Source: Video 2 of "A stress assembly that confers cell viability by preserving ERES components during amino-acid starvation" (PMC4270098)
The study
The authors starve cultured Drosophila S2 cells of amino acids and examine what happens to components of the endoplasmic reticulum exit sites, including the COPII coat subunit Sec23. They use the name Sec bodies for the GFP-Sec23-positive structures seen in starved cells.

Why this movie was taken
It is a photobleaching (FRAP) test of how Sec23 molecules move. The cells express GFP-Sec23 (shown in grey, bright = more GFP-Sec23) and were kept for 4 h in Krebs Ringer Bicarbonate buffer, which lacks amino acids. Two Sec bodies were bleached with a 488 nm laser (full power, 750 ms), one only in part and one entirely; the frames carry no labels showing which. Single panel, spinning disk microscope. Caption: an image every 10 ms for at least 20 s, then every minute; the methods give 10 ms for 14 s, then every 10 s for 2 min. The 113 frames do not clearly match either, so real time per frame is uncertain. Playback 7 frames/s. No clock or scale bar is visible in the frames supplied.

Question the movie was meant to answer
Does fluorescence change in a partly bleached and in an entirely bleached body after bleaching, and if so how fast and how much?

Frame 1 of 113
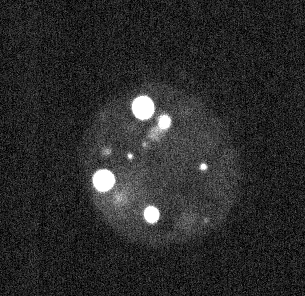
This starved S2 cell has gathered much of its visible GFP-Sec23 into a few compact Sec bodies: two large round ones, two of intermediate size and a couple of small puncta, set in a faint cytoplasmic haze that still shows the outline of the cell. The blurred patches are probably bodies lying above or below the focal plane.

In fed cells, Sec23 works at ER exit sites. Sar1-GTP recruits Sec23/Sec24 to the ER membrane, Sec13/Sec31 adds the outer coat, and Sec23 stimulates GTP hydrolysis by Sar1, so the coat cycles between membrane and cytosol as cargo leaves for the Golgi. After 4 h without amino acids, this cell holds Sec23 in large assemblies instead, perhaps as a reserve while secretory traffic is reduced.

The bleach asks how tightly Sec23 is held. Refilling of a partly bleached body could come from mixing inside it or from exchange with the cytosol, whereas an entirely bleached body can recover only from outside. A solid aggregate would do little of either.

No body shows a bleached gap or a missing sector, so the cell appears to be in its pre-bleach state. The largest bodies are saturated, so their smooth, even interiors cannot be taken as evidence of uniform Sec23, and their round outlines only hint at fluidity.

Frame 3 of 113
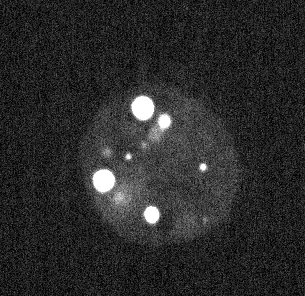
The Sec bodies hold steady: every one keeps its size and brightness, and none shows a bleached sector or disappears, so the cell still appears to be in its pre-bleach baseline. That steadiness does not mean Sec23 is immobile inside them. Molecules entering and leaving at equal rates would leave a body looking the same, and saturation would hide modest changes in the largest ones, which is why the bleach is needed.

The one small difference is in mobility. The small punctum between the two largest bodies shifts by about a third of its own width over two steps, both times toward the lower large body, while the large bodies barely move. Small assemblies meet less drag in crowded cytoplasm, so this is probably passive jostling, though a tether or cytoskeletal pull cannot be excluded from so short a track. Because its neighbours do not shift with it, drift of the whole cell is an unlikely explanation.

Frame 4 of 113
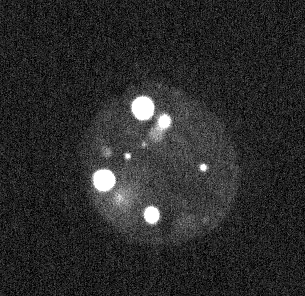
The Sec bodies and the surrounding cytosol remain at their pre-bleach baseline. Every body keeps its outline and brightness, none shows a bleached sector, and the faint cytosolic GFP-Sec23 has neither risen nor fallen noticeably. Within the limits set by saturation, the cell is therefore not visibly building or dissolving these assemblies from one frame to the next, so a sudden loss in one body could be put down to the laser rather than to spontaneous disassembly.

The small punctum between the two largest bodies moves again, but only by a fraction of its width, which fits the jostling suggested earlier without ruling out a tether. The largest body and its intermediate neighbour stay separate across a narrow gap. This says little about whether they are fluid, since even liquid droplets must touch before they can fuse.

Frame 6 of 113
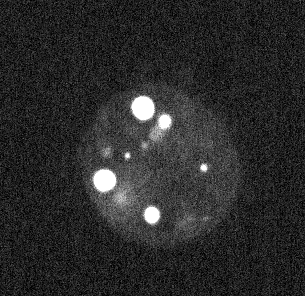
The Sec bodies are still at their pre-bleach baseline. No body has lost a sector or vanished, and the cytosolic GFP-Sec23 haze has not visibly changed, so there is no evidence yet on whether Sec23 mixes within a body or exchanges with the cytosol.

The small punctum between the two largest bodies now barely moves, instead of continuing on a course across the cell. That argues against sustained motor-driven transport over these frames and fits local jostling, perhaps confined by surrounding ER or by a tether. The other bodies shift by only a tiny fraction of their widths, and those displacements are too small to interpret as biological movement. With real time per frame uncertain, this stillness cannot be turned into a diffusion rate or a measure of cytoplasmic viscosity.

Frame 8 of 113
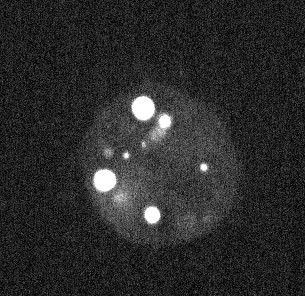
The Sec bodies remain at their pre-bleach baseline: none has lost a sector or disappeared, so these frames still cannot show whether Sec23 mixes inside a body or exchanges with the cytosol.

After its pause, the small punctum between the two largest bodies moves again, and in the same direction as before. Since the first frame it has travelled about three-quarters of its own width, almost all of it toward the lower large body, while that large body has crept slightly toward it and the uppermost one has hardly moved. The opposed shifts still rule out drift of the whole cell. A path this consistent is less like random jostling than it first seemed, and slow cytoplasmic flow or a moving strand of ER would also carry a punctum this way, though the track is too short to choose.

The faint spot beside it looks smaller and sharper than before, but its brightness jumps from frame to frame by as much, so this should not be read as Sec23 leaving or as a small body compacting. The intermediate bodies show no matching change.

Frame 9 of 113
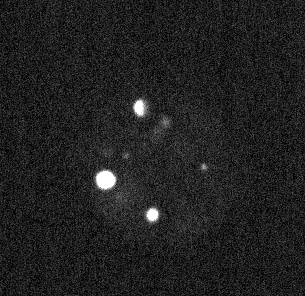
The laser has now destroyed GFP fluorescence in two Sec bodies. The uppermost large body has lost most of the half facing its intermediate neighbour, leaving a bright oval on the far side, so it is the partly bleached one. The neighbour is probably the body described as entirely bleached, but it is far from black: once the dimming of the whole field is allowed for, its outer edge keeps roughly half its expected brightness. Much of its Sec23 is presumably still there but dark, alongside a bright fraction that escaped.

The remaining lopsidedness means that bright and dark Sec23 have not evened out across the partly bleached body by this frame. That sets a limit on mixing speed, but not in seconds, and does not show that Sec23 is fixed.

The cytosolic haze, the blurred patches and the untargeted puncta all fall to about 0.3 of their brightness in the same step, wherever they lie. A uniform fall across mobile and compact pools points to lower illumination or a shorter exposure, rather than to bleaching or to Sec23 leaving the bodies. The other bodies' smaller outlines therefore reflect dimmed edges, not shrinkage, and recovery must be judged against them.

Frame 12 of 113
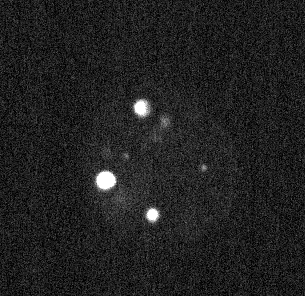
Sec23 is redistributing inside the partly bleached Sec body. Its bright oval broadens step by step into the dark half, with a graded edge, until the body is nearly round again, though the bleached side is still dimmer. The outer edge of the unbleached half stays put, so the body is neither sliding nor simply rotating. Bright molecules are probably diffusing across while dark ones move the other way, but saturation hides the matching loss expected in the bright half.

The entirely bleached neighbour stays faint, with no gain beyond noise. Supply from the cytosol, or spontaneous recovery of GFP, should have brightened it too, so internal mixing is the better explanation. Over these frames, Sec23 appears to move within a body faster than it enters from outside, which fits a fluid-like assembly rather than a rigid aggregate. The untargeted bodies hold steady, so a general change in exposure does not explain the refilling.

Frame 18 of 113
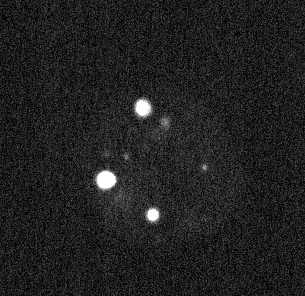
Sec23 has nearly evened out across the partly bleached Sec body. The dimmer flank fills steadily over the first few frames, then more slowly as the body becomes round and close to symmetric. That slowing is expected of diffusion, because the net flow of bright molecules falls as the difference between the halves shrinks. Saturation can mimic an early finish, though, so some gradient may remain hidden.

The half that escaped the bleach now pays for this. Its far edge draws in by about a quarter of the distance the other flank gains, and the glow just outside that edge loses around half its strength, while the neighbouring bodies hardly move. A shift of the whole body would have to be its own, so the simpler reading is that bright Sec23 has left this half as dark Sec23 arrived, which is what internal mixing requires and supply from the cytosol would not produce.

The entirely bleached neighbour shows at most a marginal gain, close to noise. This strengthens the earlier reading that Sec23 moves readily within a body but enters slowly from the cytosol, perhaps because little free Sec23 is available or because molecules seldom leave to make room. Slower exchange could still appear later.

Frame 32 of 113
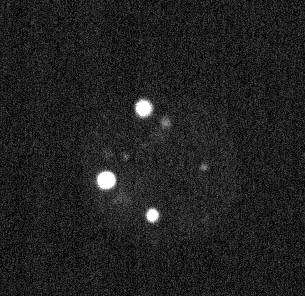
Sec23 mixing inside the partly bleached Sec body is close to complete. The formerly dark flank gains only a thin margin, mostly in the earlier part of the interval, and the body's slightly narrow outline becomes nearly circular. The untargeted bodies show no matching growth, so this looks like the slow tail of the same internal redistribution. Saturation still hides any remaining gradient in the core.

The entirely bleached neighbour remains a faint smudge with no sustained gain, although it has now had more than twice as many post-bleach frames. The partly bleached body lies close by, yet its bright Sec23 does not visibly reach this neighbour, suggesting that little Sec23 crosses between bodies or enters from the cytosol on this timescale.

The largest untargeted body changes from slightly oval to rounder. A fluid body relaxing under surface tension could do this, but so could a small turn or focus change, and the shift is too slight to decide.

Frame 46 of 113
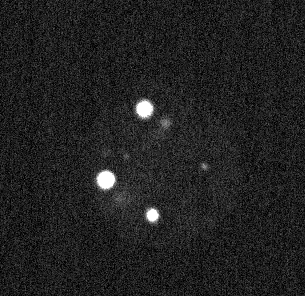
Sec23 in the partly bleached Sec body is close to its plateau. The body stays round, and its formerly dark flank gains only a little more than the opposite flank gives up. Most of that is a slight displacement toward the entirely bleached neighbour, which does not itself move, perhaps with the last of the mixing on top. Mixing should even out the surviving bright molecules without replacing the bleached ones, so the body's total fluorescence should remain below its starting level unless new Sec23 enters. Saturation prevents that check here.

The entirely bleached neighbour is now slightly brighter than it was just after the bleach, by about a fifth, while the cytosolic haze and the untargeted bodies do not rise with it. This may be the first sign of slow exchange, with bright Sec23 entering from the cytosol, although a small change in this body's depth would look the same. Laser damage that locked Sec23 in place could in principle block recovery, but the partly bleached body remixed after its own bleach, which makes general fixation by the laser less likely. A scarce cytosolic pool or rare release of dark Sec23 would explain why any entry is so slow, and these frames cannot separate the two.

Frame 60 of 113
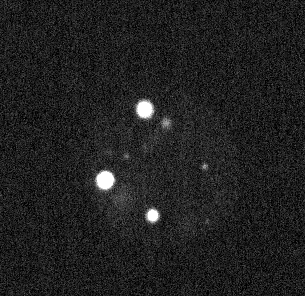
The entirely bleached Sec body is slowly brightening. It is now about a third brighter than just after the bleach, and the rise has built up over many frames without the spot becoming sharper, while the untargeted punctum across the cell, the cytosolic haze and the glow around the large neighbour stay level. That is what slow entry of bright Sec23 from the cytosol would look like. The body could also have moved slightly toward the focal plane, which one slice cannot exclude. In a companion bleach of a Sec body marked by a Sec16 fragment, fluorescence likewise returned slowly and only in part, so some exchange with the outside is plausible here.

Even if all of it is new Sec23, the gain is modest, roughly a sixth of what an unbleached body would show, so most dark Sec23 has not been replaced. The partly bleached body stays round with little new margin on its formerly dark side, which supports the earlier view that its internal mixing has levelled off. Sec23 thus still appears to move much more freely within a body than across its boundary. New Sec23 could come from the cytosol or, by way of it, from other bodies; these frames cannot identify the source.

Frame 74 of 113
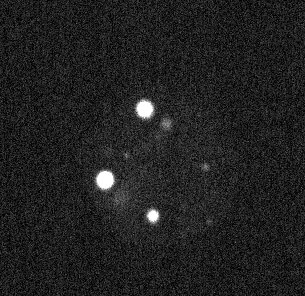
The entirely bleached Sec body stops gaining and slips back a little. It ends dimmer than at the start of this interval, but still about a fifth brighter than just after the bleach, so the earlier gain is partly kept. The untargeted intermediate body loses about a twentieth of its visible area over the same frames and the lower large one also draws in slightly. These are small but steady changes that fit gradual bleaching by the imaging light, or a slow change of depth. Either could hide continued slow entry of Sec23, or could have produced part of the earlier rise.

The partly bleached body stays round and bright, with no clear new margin on its formerly dark side, so internal mixing still appears finished. The persistent contrast between two neighbours in the same cytosol strengthens the view that Sec23 is mobile within a body but crosses its boundary slowly. Retention by binding partners inside the body is one possible reason, though this movie does not test it.

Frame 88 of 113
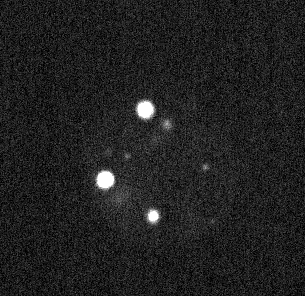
The entirely bleached Sec body fluctuates without a clear trend. Its faint glow sharpens and blurs slightly and stays about a fifth to a third brighter than just after the bleach, so the small earlier gain has neither grown into a full recovery nor disappeared. The partly bleached neighbour stays round with little new margin, as expected once bright and dark Sec23 have mixed throughout it. Exchange across the boundary is therefore slow at best, long after internal mixing levelled off, and bleaching from imaging may offset part of any entry.

The faint punctum near the cell edge, on the side away from the large bodies, travels most of its own width farther from them, steadily and in one direction, while the large bodies shift far less. Whole-cell drift cannot explain that difference. So steady a course fits a punctum carried by moving ER or cytoskeleton better than free diffusion, but the track is too short and faint to call it motor transport.

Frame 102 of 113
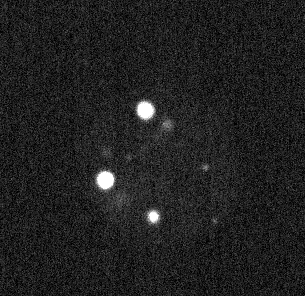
The entirely bleached Sec body dims and broadens slightly, giving up most of its earlier small gain, while its partly bleached neighbour stays round with no clear new margin on its formerly dark side. The untargeted intermediate body is also losing visible area, by about a tenth, so the loss need not mean that Sec23 is leaving. Imaging light or a shift in depth could dim both. The contrast has lasted almost to the end of the movie: bright Sec23 spread through one body, while supply from the cytosol to the other has been slow and small at most.

The small structures keep moving on their own. The punctum between the two large bodies wanders by about a quarter of its width and becomes only a little fainter. The punctum near the cell edge continues in the direction it was already taking and brightens as it goes, probably because it is coming into focus, although it could be gathering Sec23. The upper pair and the intermediate body shift together by a tiny amount while the lower large body does not, so parts of the cytoplasm, rather than the whole cell, may be drifting.

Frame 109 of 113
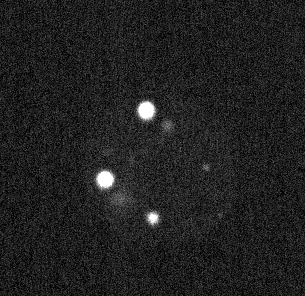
The entirely bleached Sec body shows no new gain of bright Sec23: it holds its faint level, then dims by about a sixth and spreads in the last step, while its partly bleached neighbour remains round and bright.

The structures barely move until that step, when several shift at once in different directions. The intermediate body steps away from the two large ones, and the faint punctum near the cell edge jumps by more than its own width and dims. The jump comes exactly 100 frames after the bleach frame, as it does in two companion bleach recordings, so it probably marks the switch to the slower phase of recording. If so, Sec23 entry stays undetectable over a longer wait as well, although the change in focus limits that test.

The differing directions rule out simple sideways drift, so the bodies have probably been jostled or carried by cytoplasm. The intermediate body dims as the blurred one beside the lower large body brightens, suggesting a depth change rather than Sec23 transfer.

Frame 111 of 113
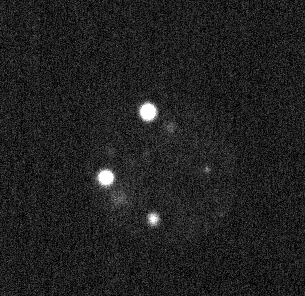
The entirely bleached Sec body takes up no detectable bright Sec23: it dims by about a quarter, while its partly bleached neighbour stays round with no remaining dark side. The two shift together in roughly the same direction, so they may share a patch of moving cytoplasm or ER, yet bright Sec23 does not visibly pass between them.

The bodies shift at both steps, most at the second, when the lower large body moves opposite to the upper pair. They shift more per frame than through most of the recording, which supports the suggestion that frames are now more widely spaced.

Many brightness changes here look like bodies moving in depth. The intermediate body loses visible area and then regains much of it, the blurred body beside the lower large one brightens and falls back, and the lower large body's outline draws in by about a tenth. Assembly and disassembly would hardly reverse from one frame to the next, and the cytosolic haze does not brighten as released Sec23 should make it, although a small release could be lost in the noise. The same depth changes could account for the dimming of the bleached body.

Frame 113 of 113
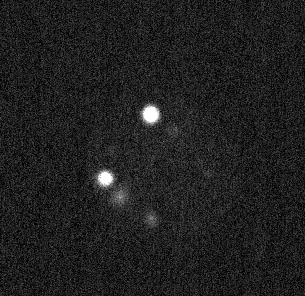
The entirely bleached Sec body ends the movie without regaining its brightness. It is even fainter in the last frame, while its partly bleached neighbour stays round and bright. They shift together by a fraction of the bright body's width, so the last dimming probably owes something to focus.

Almost nothing moves at first. Then, in a single step, the untargeted intermediate body loses most of its brightness and blurs, the punctum across the cell almost vanishes, and the blurred body beside the lower large one brightens. These opposite changes fit bodies moving in depth, or the cell tilting or changing shape, better than Sec23 transfer or disassembly. Two companion bleach recordings show the same order at the same point, three steps with movement, one nearly still and then a jump, so the pattern probably comes from uneven frame spacing rather than from the cell stopping and starting.

Overall, Sec23 evened out within one body within a few dozen frames, whereas the other brightened by at most about a third of its post-bleach level, slowly, and then lost that gain as it dimmed along with untargeted bodies. This fits a fluid-like assembly that exchanges slowly with the cytosol over the recorded time; saturation, focus changes and the uncertain clock prevent a rate or recovery fraction.

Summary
In this starved S2 cell, Sec23, which normally cycles on and off ER exit sites, is concentrated in a few round Sec bodies above a faint cytosolic pool. Through frame 8 the bodies are steady. By frame 9 the laser has darkened most of one half of the uppermost large body and, probably, its intermediate neighbour, which still keeps roughly half its expected brightness at its edge. The whole field also falls to about 0.3 in that step, most likely through a change in illumination or exposure. Sec23 then mixes inside the partly bleached body: bright molecules spread into the dark half by frame 12, nearly even out by frame 18 as the spared half draws in, and level off between about frames 32 and 46. The neighbour brightens slowly, by about a third between frames 9 and 60, and then dims again as the untargeted bodies dim. Sec23 therefore moves readily within a body but crosses its boundary slowly, as in a fluid-like assembly that retains its contents. Late jumps, from frame 109 to 113, probably reflect longer, uneven gaps between frames and movement in depth rather than disassembly. The frame spacing is not known, so these times cannot be given in seconds.

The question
The movie answers this partly. Sec23 fluorescence returns to the dark half of the partly bleached body, about half of it within some four or five frames of the bleach and most by frame 18, with a slow tail to about frames 32 to 46. The glow outside the spared half weakens at the same time, which favours internal mixing over supply from the cytosol. The entirely bleached body shows only a small, slow rise, peaking near frame 60 at roughly a sixth of what an unbleached body would show. It is above the noise and absent from the haze and the untargeted punctum, but a depth change could contribute, and it is lost by the end. A companion bleach of a Sec body marked by a Sec16 fragment also regained fluorescence slowly and in part, from about a tenth to about a quarter of its starting level. Absolute speed and recovered fraction remain open: there is no reliable clock, saturation hides intensity in the bright body, focus and gradual dimming complicate the faint one, and each condition has one body, identified only by its appearance. If the 100 frames from frame 9 to 108 cover the stated 14 to 20 s, mixing was half complete in about a second or less.

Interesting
1. The partly bleached body and its neighbour keep nearly the same gap throughout, even while moving together between frames 109 and 113, and never fuse. They may share an ER region or tether that also keeps them apart. Confidence is moderate for the joint movement and low for a tether. Imaging in depth with an ER marker, then disrupting microtubules or actin, would test this.

2. One cell holds both large bodies and small puncta. If Sec23 exchanges slowly, large bodies may grow mainly by fusion, which this movie does not show. In starved or salt-stressed mammalian INS-1 cells, small foci fuse into Sec bodies (PMC10112967), and the companion movie of body formation shows many small sites giving way to a few bright ones. Whether S2 bodies this large arise the same way is a guess; following single foci from the start of starvation would distinguish fusion from growth out of the cytosol.

3. Small puncta sometimes move steadily in one direction while large bodies stay nearly still: the middle one before the bleach by about three-quarters of its width, and the one near the cell edge between about frames 65 and 105. Moving ER or cytoskeleton could carry them, and meetings with larger bodies could follow. Confidence is good for the movement and low for the cause; imaging in depth with an ER or microtubule marker would help.

